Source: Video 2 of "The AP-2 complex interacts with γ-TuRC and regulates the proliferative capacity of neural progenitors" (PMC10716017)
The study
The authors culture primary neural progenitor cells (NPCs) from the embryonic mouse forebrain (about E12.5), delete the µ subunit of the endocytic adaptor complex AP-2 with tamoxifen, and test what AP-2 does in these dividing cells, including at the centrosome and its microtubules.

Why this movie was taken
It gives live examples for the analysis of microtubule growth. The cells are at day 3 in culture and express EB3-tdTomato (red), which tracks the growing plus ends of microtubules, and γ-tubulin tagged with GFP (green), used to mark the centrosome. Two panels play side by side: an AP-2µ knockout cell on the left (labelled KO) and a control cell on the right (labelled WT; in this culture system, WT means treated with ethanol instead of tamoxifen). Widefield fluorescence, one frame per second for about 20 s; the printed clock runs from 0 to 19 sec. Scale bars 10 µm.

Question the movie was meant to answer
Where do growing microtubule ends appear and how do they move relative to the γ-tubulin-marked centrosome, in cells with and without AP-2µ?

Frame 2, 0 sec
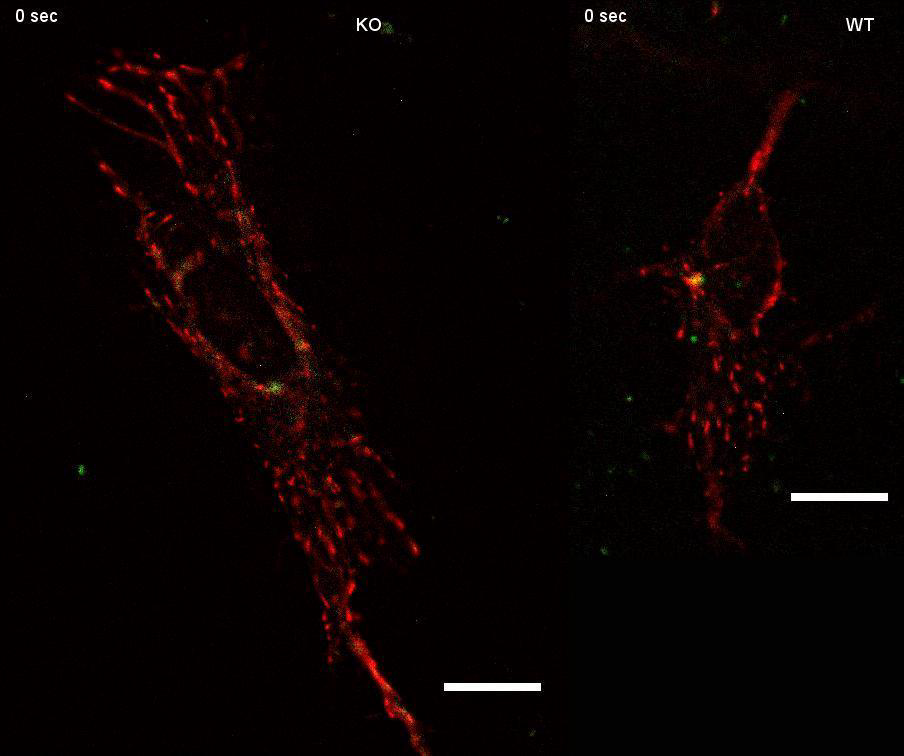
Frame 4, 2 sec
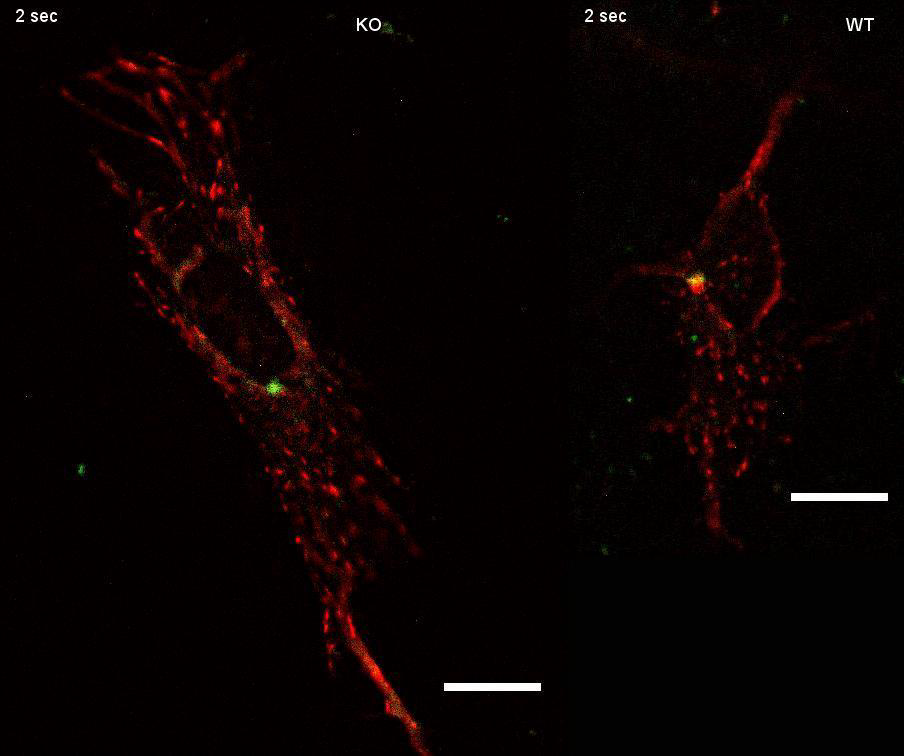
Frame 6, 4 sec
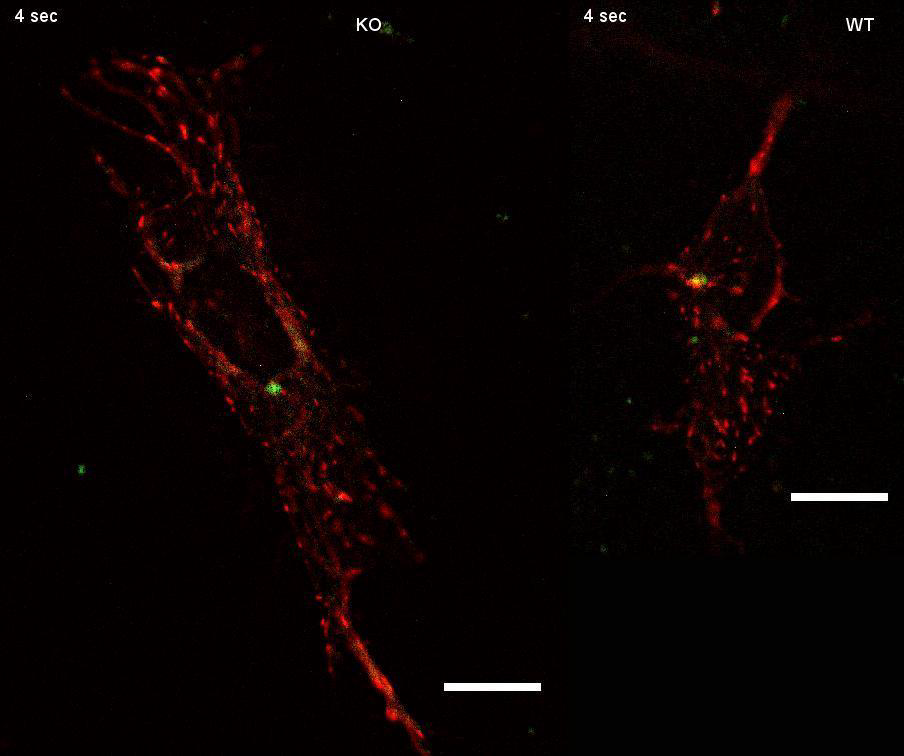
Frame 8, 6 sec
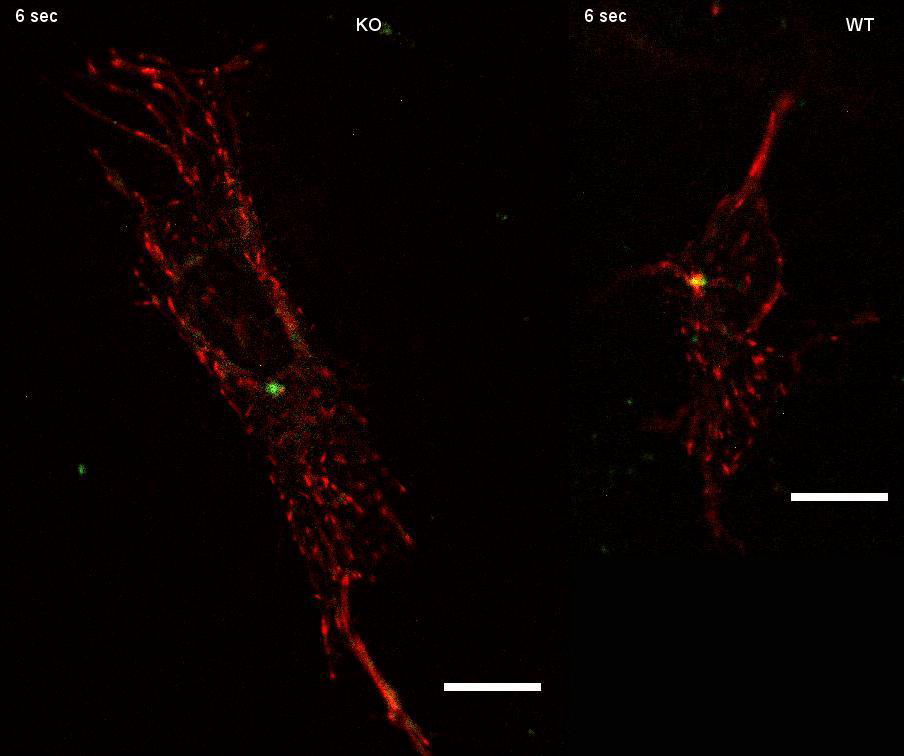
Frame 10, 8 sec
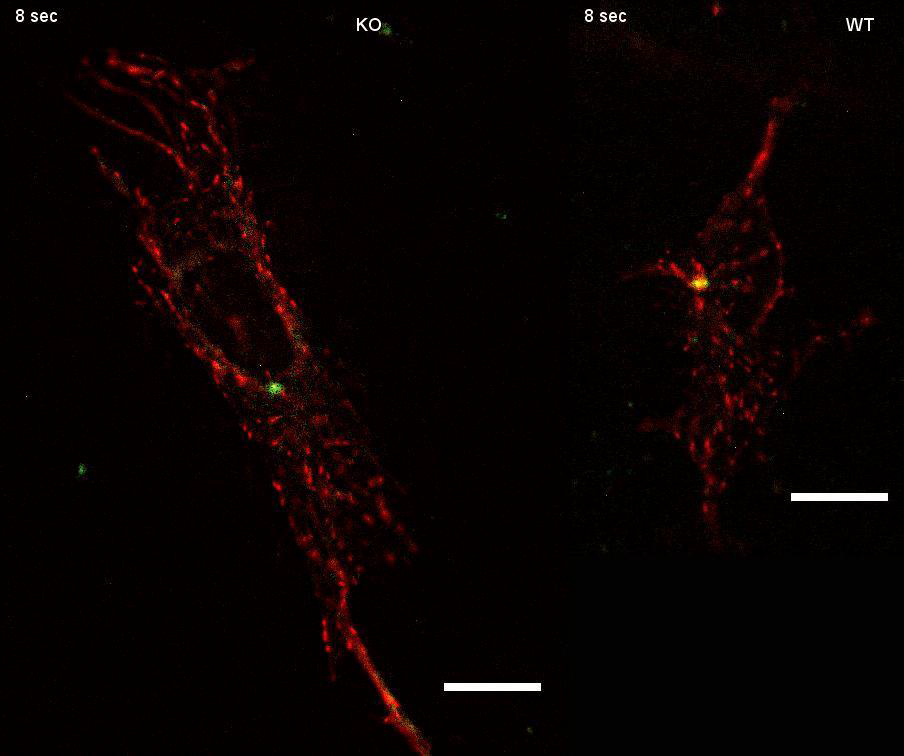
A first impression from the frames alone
The knockout centrosome keeps compact γ-tubulin but builds no sustained EB3 focus. Seen: the knockout's γ-tubulin spot stays compact and often bright through 19 s, yet EB3 on it averages only about two fifths of the control's (earlier measurement). The rest of the cell is full of comets, so a general polymerisation failure does not explain it. Known: γ-tubulin at a centrosome need not be active; ring complexes need activators, and new microtubules can be released or anchored. Inference: loss of AP-2µ may uncouple γ-tubulin recruitment from nucleation or retention. Alternatives are EB3 drawn away by many other ends, different expression, cell-cycle stage or focal depth. One cell per condition.

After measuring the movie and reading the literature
Knockout centrosome shows little microtubule growth in movie
In the one mouse neural progenitor lacking AP-2 that is shown, the centrosome keeps its γ-tubulin spot but lacks the bright star of growing microtubule ends seen in the one control cell, a difference the authors already report in milder form across many cells.

What cannot be tested here comes first: there is 1 knockout and 1 control cell, with no replicate movie, regrowth or rescue, and my count of comet tracks starting within 2 µm did not differ (2 knockout, 3 control).

Both cells carry a steady γ-tubulin-GFP spot for 20 s. In the control, EB3 piles up on it and comets leave in many directions; in the knockout the spot is nearly pure green while the rest of the cell is full of comets. Knockout EB3 on the spot is half the control in raw value and 0.40 after dividing by cytoplasmic EB3, without overlap in 20 of 20 frames, though γ-tubulin is no dimmer. The first reader's number holds.

Much of the knockout's red there is leak: an isolated green-only spot shows red at 0.47 of green. After subtraction the knockout equals its surroundings (0.98) and the control stands 6.8-fold above. Against 400 random positions the control is at the top at every leak setting; the knockout ranges from the 85th to the 1st percentile between leak 0.35 and 0.58. 'Much weaker than control' is therefore firm, 'none' depends on the correction. My earlier claim of a persistent EB3 spot beside the knockout centrosome failed the same control and is withdrawn. Also against a simple reading, the knockout has as many EB3 peaks at 1-2 µm as the control or more; it has fewer at 0-1 and 2-3 µm.

The likeliest cause is reduced centrosomal microtubule output with bulk growth intact. The movie cannot show this, but the paper does: these cells are its Fig 3I. Over 19 control and 16 knockout images fewer outward tracks start within 2 µm, and nocodazole regrowth gives fewer centrosomal microtubules (11.38 to 8.44) and more acentrosomal regrowth (14.5 to 40.2%); MEFs agree. Those effects are modest, so this pair is an extreme example.

The proposed uncoupling of γ-tubulin recruitment from nucleation or retention is untested. Total γ-tubulin is unchanged, but GCP2 and GCP3 at the centrosome fall and pericentrin is disorganised, which favours missing or incomplete ring complexes over intact inactive ones. Anchoring was not addressed. Shape and early differentiation may contribute.

A γ-tubulin spot without normal nucleation is known after ch-TOG loss, and fewer centrosomal comets after loss of glutamylation. What is left is one intensity ratio from one cell pair, restating the source paper's result.

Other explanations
(1) Cell-to-cell variation, shape, cell-cycle stage or early differentiation: KO NPCs are elongated and Dcx-positive cells are doubled; sole cause about 20%, contributor about 45%; not testable with 1 cell each. (2) EB3 drawn to many ends, or lower expression: KO cytoplasmic red is not lower (33 vs 27); about 5%, but per-panel contrast is unknown, so expression cannot be compared strictly. Reviewers criticised EB3 overexpression in the first version. (3) Focus: γ-tubulin is sharp in the same frames; an aster above focus is not excluded in widefield; about 5%. (4) Display: leak raises KO red and saturation lowers control red, both against the effect; rejected as cause. (5) Release or poor anchoring rather than failed nucleation: a sub-form of the main explanation, not separable here; a reviewer noted anchoring was not addressed.

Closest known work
PMC10716017 (opened, source): same cells and same conclusion, reduced centrosomal growth with bulk growth intact; only the EB3/γ-tubulin intensity ratio is not given. PMC9879976 (opened): ch-TOG depletion in interphase reduces centrosomal nucleation while about half the γ-tubulin stays, nearly all in the centriole lumen; same separation of a γ-tubulin spot from nucleation, different protein and cells. PMC12084555 (opened): loss of centrosomal glutamylation lowers EB1 comets and regrowth, with less γ-tubulin recruited. PMC10940162 (abstract only): CAMSAPs and nucleation factors control release from γ-TuRC in vitro. What is left as new: only a one-cell intensity ratio.

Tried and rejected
Raw red on the KO spot as real EB3: mostly leak from green. A persistent EB3 focus 1 µm beside the KO centrosome: fails the random-position control, 22% of positions match it. Track starts near the centrosome: 2 vs 3 within 2 µm, no difference; the control aster is visible by eye yet gives few tracks, so the test lacks power. Peak counts at 1-2 µm: no deficit in KO. Saturation or leak as cause: both act against the effect. Bleaching: whole-frame red falls about 8%. Repeat in Video 1: no EB3.

